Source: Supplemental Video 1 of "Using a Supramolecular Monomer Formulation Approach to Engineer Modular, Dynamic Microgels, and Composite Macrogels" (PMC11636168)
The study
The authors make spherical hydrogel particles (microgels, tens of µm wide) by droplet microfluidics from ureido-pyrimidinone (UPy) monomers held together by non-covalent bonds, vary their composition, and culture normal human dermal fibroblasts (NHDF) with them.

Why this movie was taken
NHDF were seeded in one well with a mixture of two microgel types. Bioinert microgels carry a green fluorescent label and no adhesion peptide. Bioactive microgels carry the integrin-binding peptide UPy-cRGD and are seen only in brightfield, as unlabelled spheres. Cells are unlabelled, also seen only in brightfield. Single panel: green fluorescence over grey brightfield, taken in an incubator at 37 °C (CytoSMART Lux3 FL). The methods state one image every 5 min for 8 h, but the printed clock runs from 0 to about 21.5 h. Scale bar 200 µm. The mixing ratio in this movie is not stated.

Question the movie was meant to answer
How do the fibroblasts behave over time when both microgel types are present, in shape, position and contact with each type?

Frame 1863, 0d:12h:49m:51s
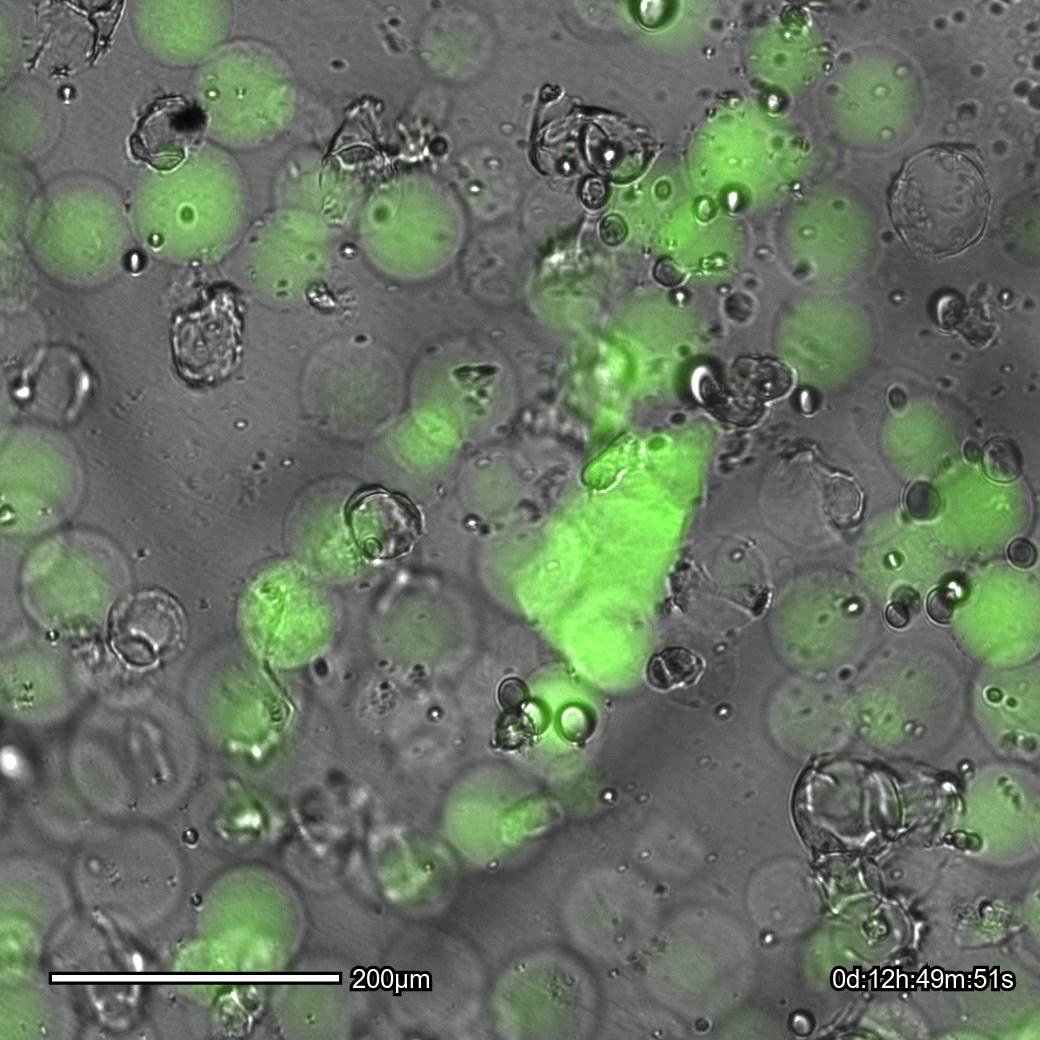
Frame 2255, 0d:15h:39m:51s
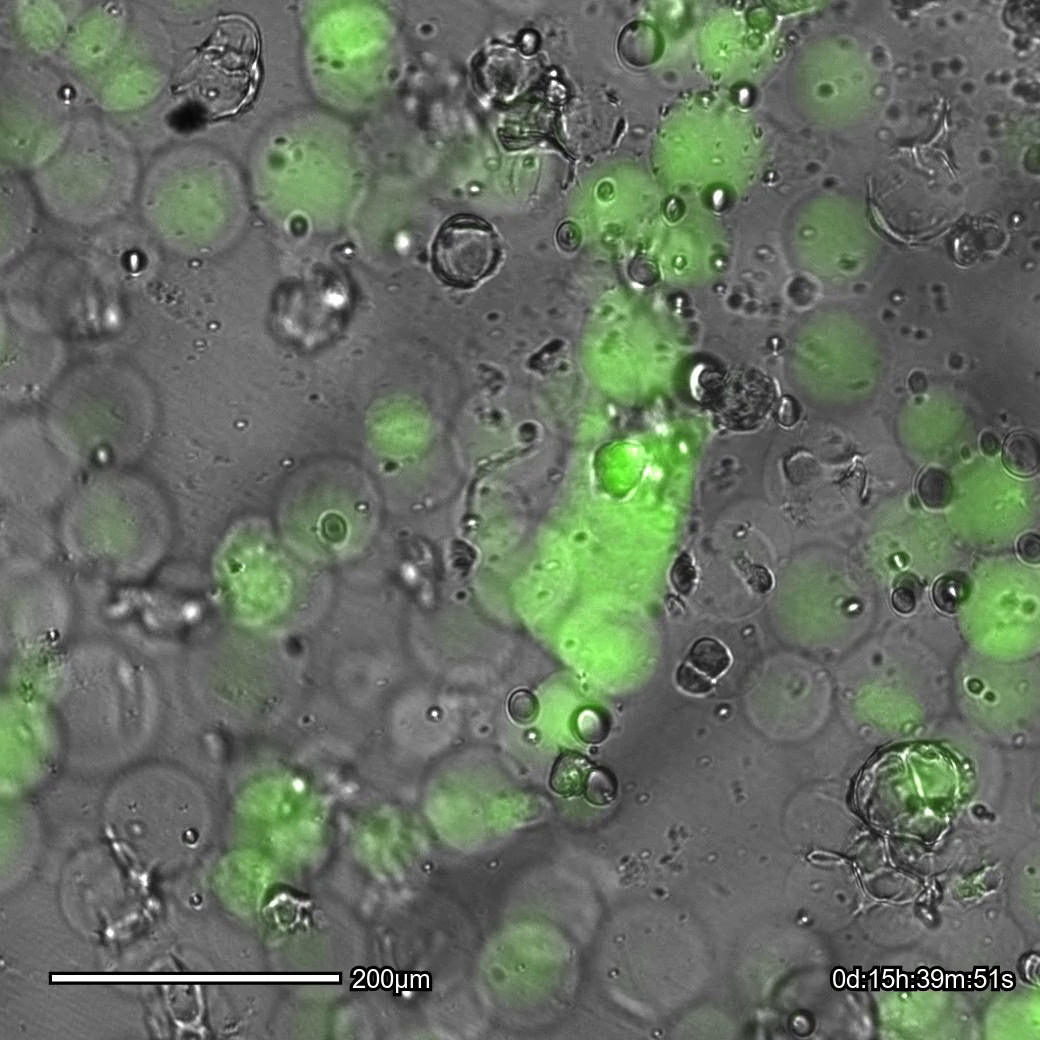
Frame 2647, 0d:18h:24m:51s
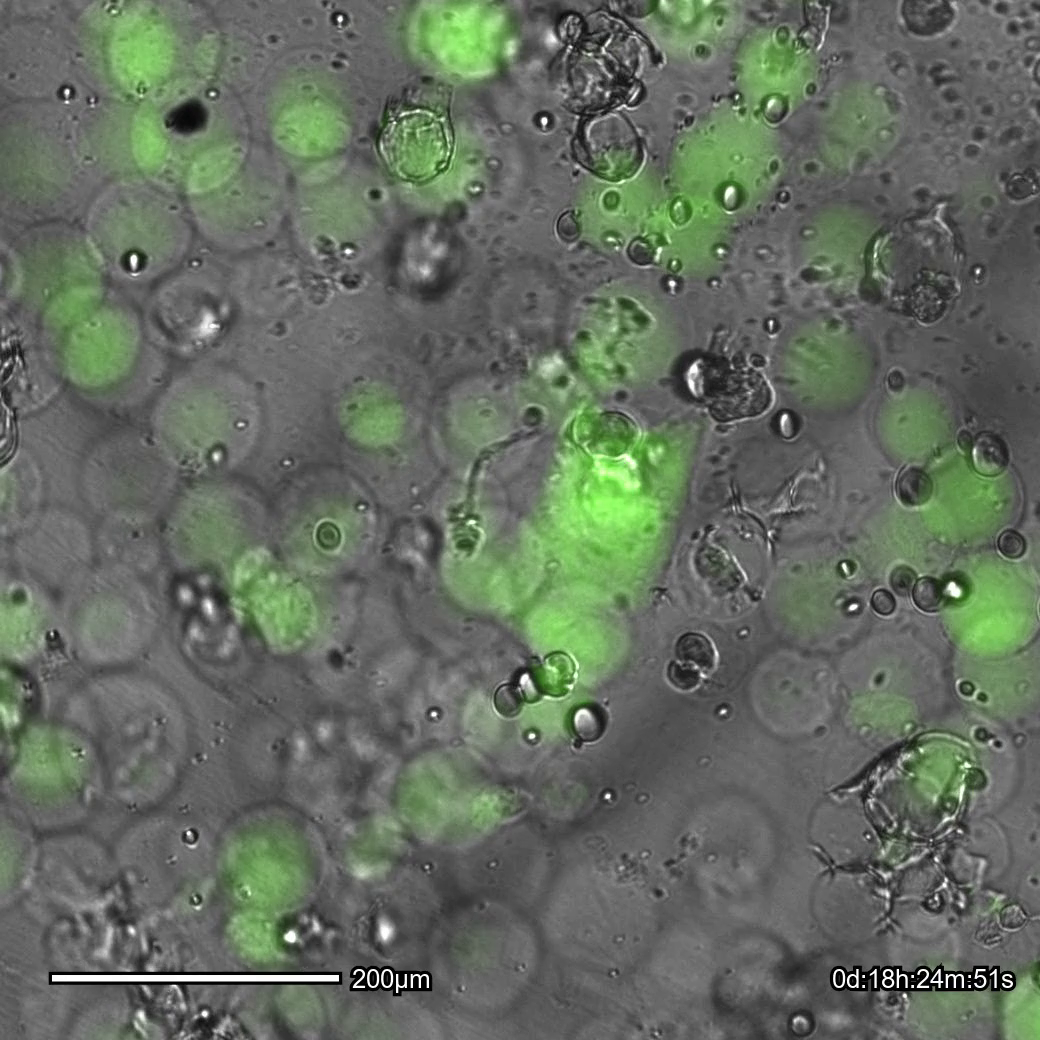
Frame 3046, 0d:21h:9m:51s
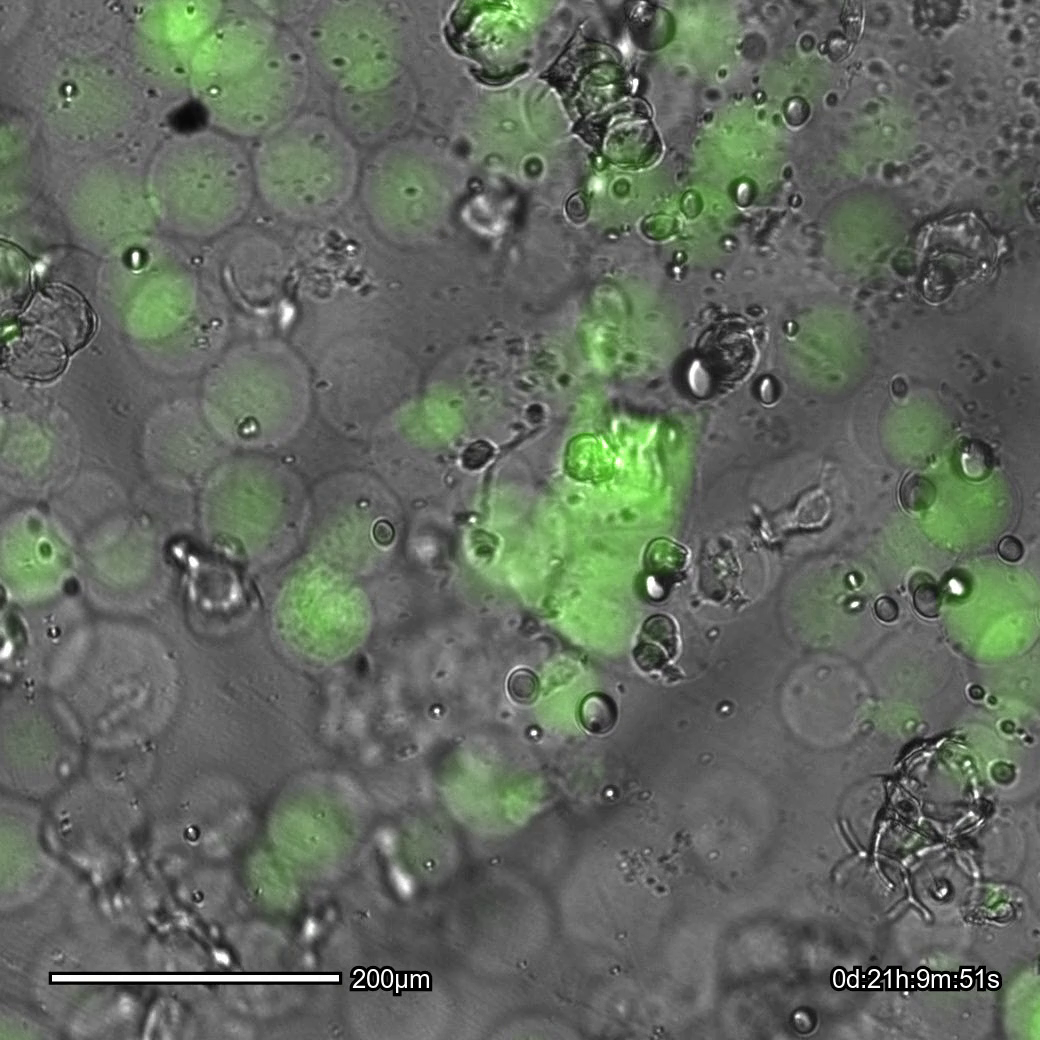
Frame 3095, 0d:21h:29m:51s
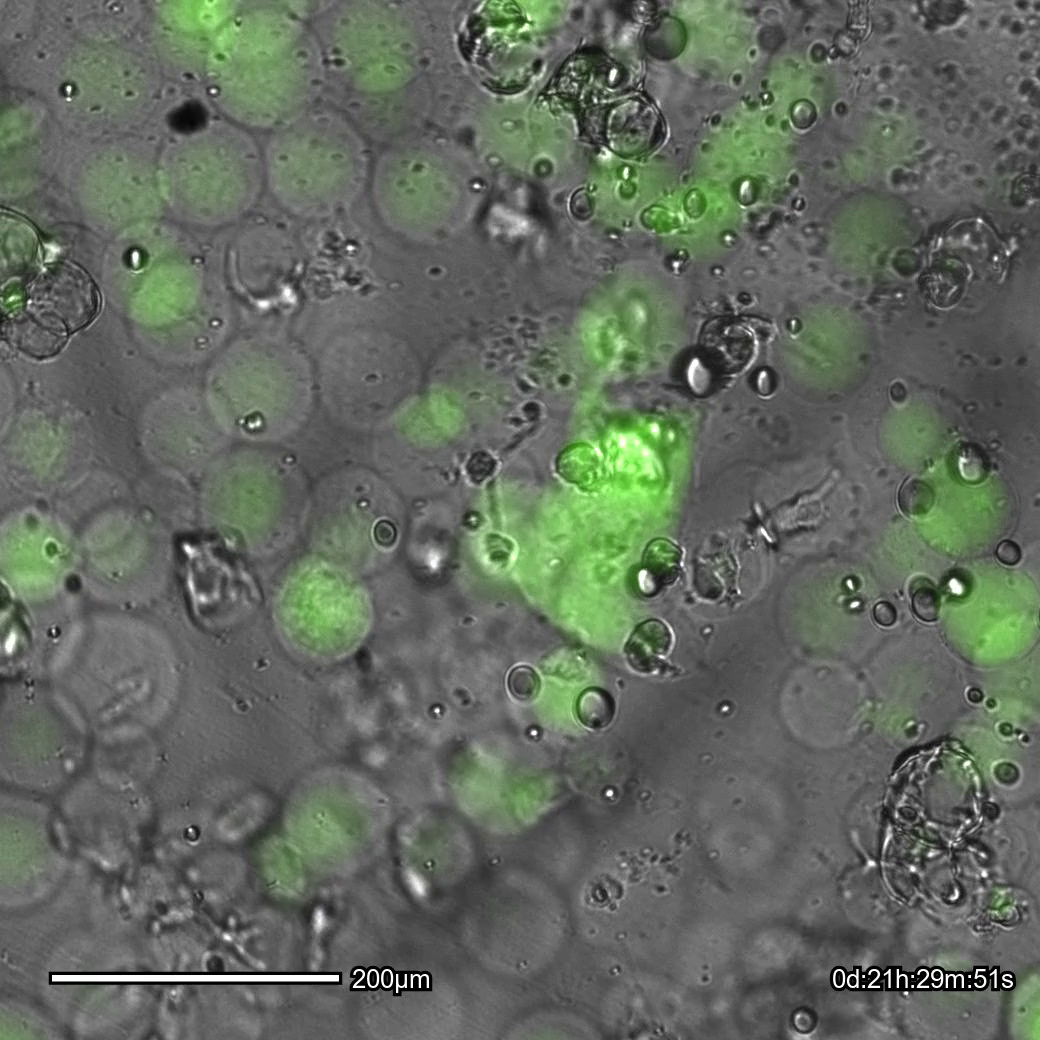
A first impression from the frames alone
A cell coat encircles a sphere that carries the inert label for several hours. Seen: from about 15h19 to 19h34 the label lies inside the ring of cell arcs in the lower-right assembly, and ring and label stay together while the processes around them are remodelled. By about 20h14 little label remains there. The notes describe this assembly as cRGD spheres only. Known: the inert gel lacks an integrin ligand, so a stable wrap on it is unexpected. Inference: (a) a labelled sphere is trapped or stacked inside a cage held by cRGD neighbours, so cells would be building mixed-composition units; (b) labelled UPy monomer has moved into the cRGD gel, or cRGD monomer or cell-made matrix has reached the inert gel and made it adhesive; (c) it is overlap in projection. Option (b) would mean the two gels do not stay chemically distinct in co-culture.

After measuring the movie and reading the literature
Green bead slides past a cell-wrapped bead
A dye-labelled bead that cells should not stick to seems for several hours to lie inside a shell of cells, but tracking shows it comes in from the side, overlaps a separate unlabelled cell-covered bead, and then mostly separates again.

No z-sections, staining or second movie exist, so contact, stacking order and cause are untested. What follows rests on one reported event and three comparison overlaps in the same movie.

Fibroblasts given cRGD-bearing (unlabelled) and inert (green) beads should wrap only the former. The first reader saw green inside a cell-wrapped ring from about 15h19 to 19h34 and asked whether an inert bead was caged, had become adhesive, had shared its dye, or only overlapped the ring.

The green is there at those times. But at 14h the ring is already present with almost no displayed label (0.3-0.6 counts), and a green bead of about 47 counts stands beside it. The centres close from 107 to 17 px by 16h30 and reopen to 62 px by 21h30; the share of the green core inside the ring goes from 0 to 0.99 to 0.17. Ring centres are hand-picked, yet 10 px errors leave the order unchanged. Afterwards the rest of the ring is again at 0.7-0.8 counts. One bead carrying both coat and label would not do this; two separate beads would.

Three other overlaps were measured. Two of three cleared completely. In the third, the ring kept 16-23 counts until it vanished, but the green bead left behind is larger and bears one round cell, no wrap.

Against this reading: during overlap the far part of the ring reads 3-5 counts, perhaps blur; the target's green rose 44-48%, while 0 of 10 controls rose clearly by frame 2299 and 1 of 10 by frame 2389; and separation is incomplete at the end. I cannot explain the rise. The overlay also sets weak green to zero, so faint dye transfer cannot be excluded.

The green bead moved 49 px, which might suggest pulling by cells. But 10 control beads moved 10-44 px over the same time, some on poor tracks, so pulling is only a possibility (0.25).

The source paper's Figure 5D shows actin rings on cRGD beads with unwrapped inert beads around them. The S6 caption reports dye exchange over days, and the text suggests cRGD may migrate too, with little effect on adhesion. S5, the stills of this time-lapse, could not be displayed. The nearest outside work, cell-driven hauling of all-adhesive microgels (PMC13248798), has no inert beads. What remains is a caution: green inside a cell ring here is best read as overlap. Interest is low.

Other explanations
(a) Labelled sphere trapped in a cage held by cRGD neighbours. For: the two stay overlapped for hours and the green sphere moved 49 px. Against: it moves out again (0.17 of the core inside at 21h30, range 0.02-0.38), and 10 control spheres moved up to 44 px, so motion alone does not show pulling. Transient mechanical coupling about 0.25; stable mixed unit about 0.05.
(b1) Dye moved into the cRGD gel. For: weak green in the far ring during overlap. Against: this is gone once the disc leaves; label arrives as a displaced disc; the paper's exchange takes days. About 0.02. Limit: the overlay sets weak green to zero, so faint transfer would be invisible.
(b2) Inert gel became adhesive and was wrapped. Against: the coat pre-dates the arrival and no coat is seen following the green as it leaves (1 of 1); no staining. About 0.05.
(d) Drift, splice or repeat. Against: drift at most 3 px; repeated frames are the video holding each image. Excluded. The green of the large chunk shifts by up to 19 px, so some green motion may be optical or passive.

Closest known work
Nearest: PMC11636168 (source, opened): same system, reports selectivity for cRGD gels, dye exchange over days and the cRGD-migration idea. What is left as new: only that green can lie inside a cell ring by overlap, which is an imaging caution and not a biological result.
PMC13248798 (opened, passages): fibroblasts translate and rotate GelMA microgel aggregates. Same: cells move microgels. Differs: all gels adhesive, no inert gel.
PMC11468203 (opened, passages): UPy bulk gels; cells stay round without UPy-cRGD, and exchange governs ligand effect. Differs: no microgel mixture.
PMC10074101 (opened, one passage): cell-adhesive micromaterials; I found no inert/adhesive mixture in what I read.
PMC12538559 (abstract only): simulation of UPy exchange.

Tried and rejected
Template tracking of a supposed debris spot failed; a fixed bright mark replaced it (match at least 0.96). The automatic ring fit jumped between cell arcs, so rings are hand-picked and tested with 10 px shifts. I first took the green rise as shared with a neighbour; the controls do not support that. I first gave control movement as 3-44 px and held cell pulling at 0.6; recomputed, 10 controls moved 10-44 px by frame 2389 and the green chunk shifted up to 19 px, so pulling is lowered to 0.25. Searches for mixed-gel precedents found none nearer than the source.

